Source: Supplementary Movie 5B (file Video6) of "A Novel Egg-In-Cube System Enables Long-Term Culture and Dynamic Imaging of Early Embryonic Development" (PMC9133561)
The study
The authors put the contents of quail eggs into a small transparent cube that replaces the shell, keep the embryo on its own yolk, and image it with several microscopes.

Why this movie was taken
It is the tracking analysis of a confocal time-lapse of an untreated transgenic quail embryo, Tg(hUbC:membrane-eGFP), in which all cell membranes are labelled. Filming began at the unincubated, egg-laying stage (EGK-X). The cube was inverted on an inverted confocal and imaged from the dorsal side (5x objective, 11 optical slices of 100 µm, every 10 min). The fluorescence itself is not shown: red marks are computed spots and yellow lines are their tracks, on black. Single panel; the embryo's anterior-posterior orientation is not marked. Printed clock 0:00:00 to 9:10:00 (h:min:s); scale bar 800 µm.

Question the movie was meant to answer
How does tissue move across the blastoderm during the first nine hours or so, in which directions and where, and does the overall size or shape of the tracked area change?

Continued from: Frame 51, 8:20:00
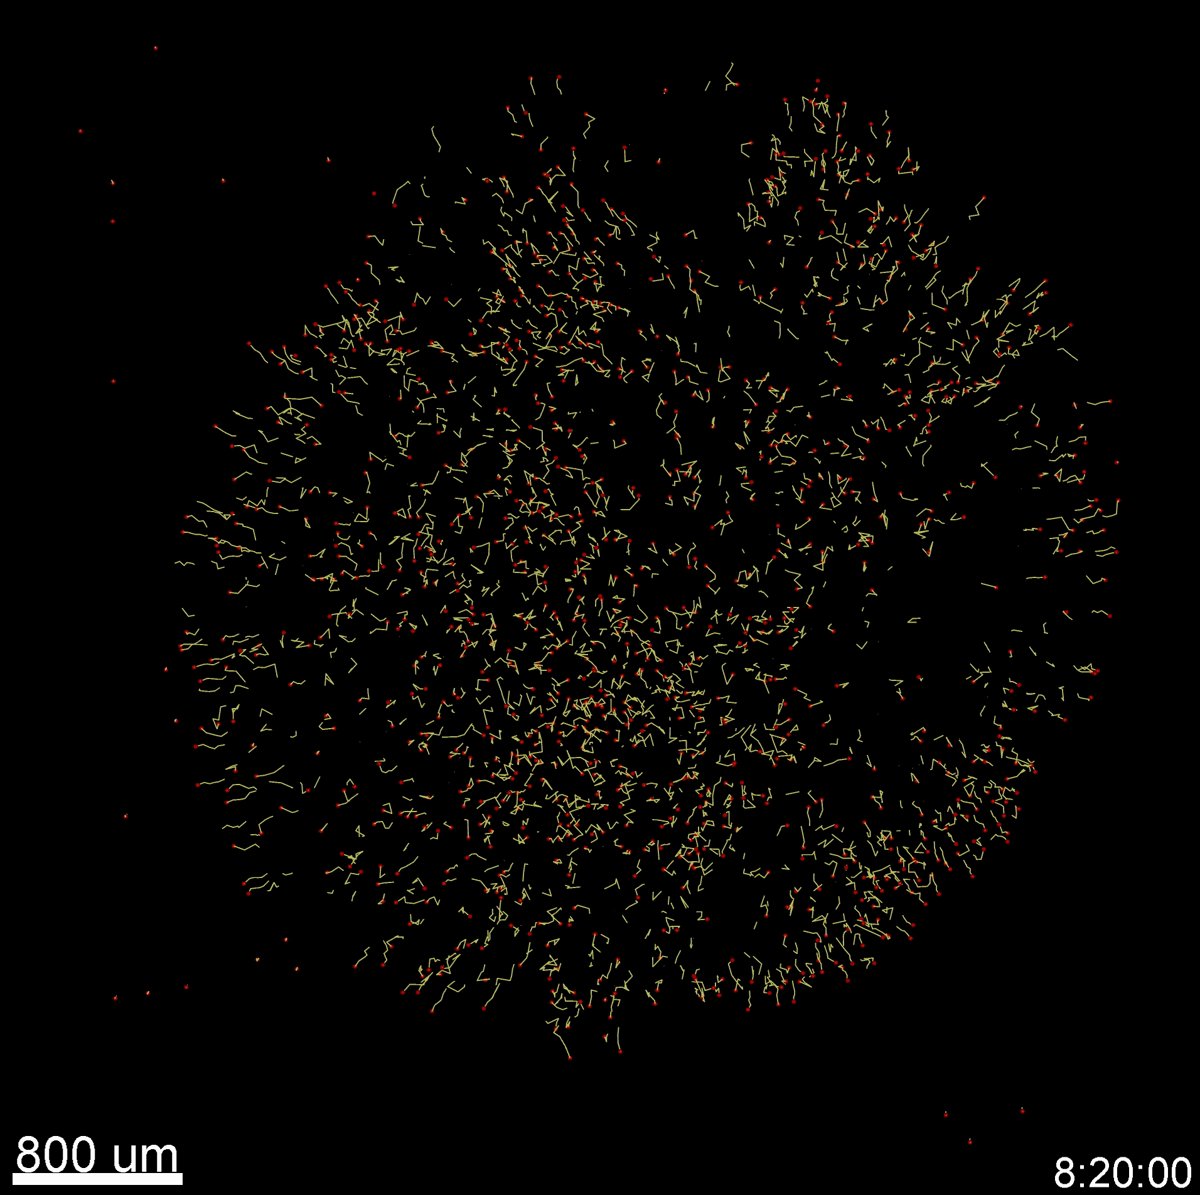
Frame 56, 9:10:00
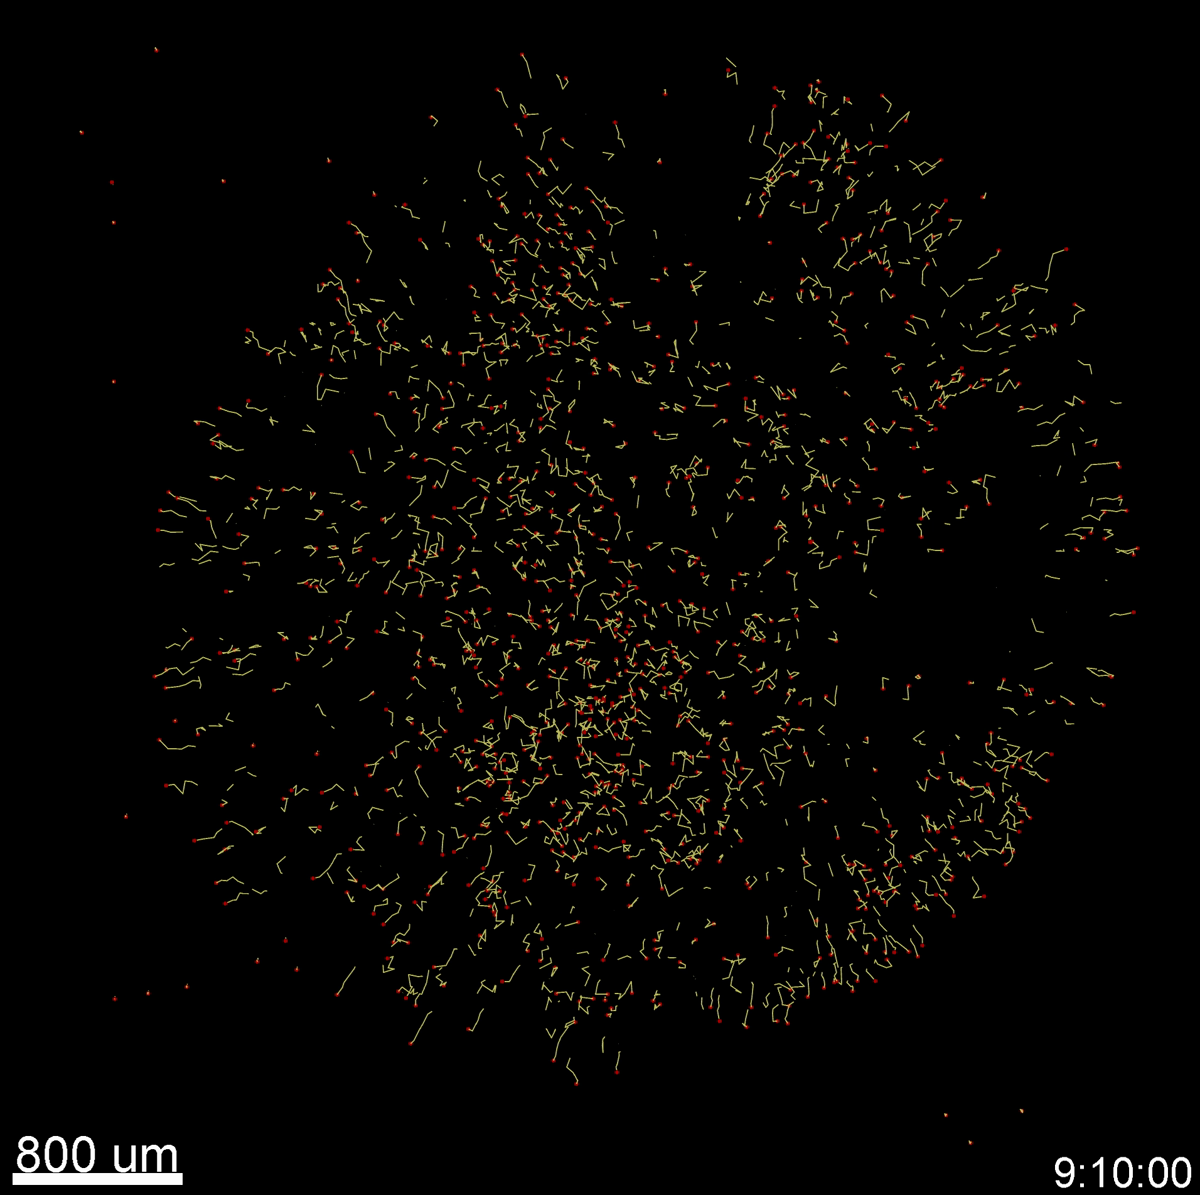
The blastoderm is still spreading by epiboly as the movie ends, and no side has stalled. Both flanks moved outward by about 90-110 µm in 50 minutes, and the leading margin and far tip by roughly 110-120 µm. One oblique stretch beside the tip, in a region that had lagged, now gained about 120-180 µm, reaching about 3 µm/min. The border of one flank has passed a stationary spot beyond it, so tissue is moving over a fixed surface.

The disc is now about 4.6 by 4.8 mm, roughly twice its starting area, and still nearly round; its radius grew by 1.2-1.3 µm/min on average. Edge cells probably crawl and pull the sheet in shifting local bursts, while flattening and division may supply area. Spot-poor zones behind the rim fit thinning, but also weak detection.

Inside, averaged tracks still show the paired vortices, now somewhat weaker: midline tissue moves toward the leading margin at about 1.4 µm/min, fed mainly from one side at about 2 µm/min. The blastoderm thus ends with epiboly around a streak-type flow whose posterior end is probably the far margin. A streak itself cannot be seen in spots and tracks.

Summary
A newly laid quail blastoderm is a cell sheet on yolk. In avian embryos, edge cells crawl outward over the vitelline membrane and pull the attached sheet behind them (PMC9490332). Here the sheet starts nearly circular, about 3.3 mm across, and spreads slowly and unevenly to 3:10. From 4:00 opposite borders separate, so it is expanding rather than only sliding. By 5:30 it measures about 3.9 by 4.05 mm and at 9:10 about 4.6 by 4.8 mm, roughly double its starting area and still fairly round. Outward tracks dominate the rim. Deeper tracks look mixed singly, but averaged over neighbours they form two counter-rotating vortices, emerging by 4:00, clearest from 4:00 to about 6:00 and present to the end. Midline tissue streams from the far toward the leading margin, fed from both sides. This matches the flows that build the primitive streak (PMC7511600), so the far margin is probably posterior. Twice (2:30-2:40 and 5:50-6:00) the whole disc slipped in one step. Edge crawling and posterior contraction are likely causes, not seen here.

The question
Largely answered. The tracked area roughly doubles and stays nearly round. The flanks and far margin move outward by about 550-750 µm and the leading margin by about 800-900 µm, shifting the outline's centre by about 150 µm, some 50 µm of it from the two slips. The interior moves as paired vortices: about 1 µm/min along the midline at 3:10-4:00, about 2 µm/min from 4:00 to 7:40 and about 1.4 µm/min at the end. Convergence lies between the centre and the far margin, with return streams roughly 0.9 mm to either side. The parallel oblique tracks of 2:40-3:20 record the first slip, not a flow. The axis is inferred from flow alone, and no streak can be seen in spots. In another embryo of the study, filmed from the same stage, a streak is visible by about 7:10, so this timing is plausible.

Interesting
1. The vortices strengthen while epiboly continues around them. A contractile ring at the embryo margin drives such rotation in quail (PMC11424473). Confidence is high for the flow, moderate for the axis, low for the cause or cell layer here. Test: compare the fluorescence of this embryo at 9:10 with the predicted midline, then block myosin locally at the far margin.

2. Spreading accelerates. Mean radial growth rises from about 0.8-0.9 µm/min before 3:10 to 1.4 by 5:30 and 1.6-2 after 6:50. Edge cells may be strengthening their grip, or the egg still warming. I am fairly confident of the trend, not the cause. Test: prewarm eggs, log temperature and image edge-cell protrusions at high magnification.

3. Outlying spots on several sides drift outward by roughly 25-75 µm up to 5:30, then nearly stop. The membrane or yolk surface may be stretching or flattening, adding slightly to early spread. Confidence is moderate for the drift, low for its cause; a focus or scale change is possible. Test: place beads on the membrane, with and without an embryo.

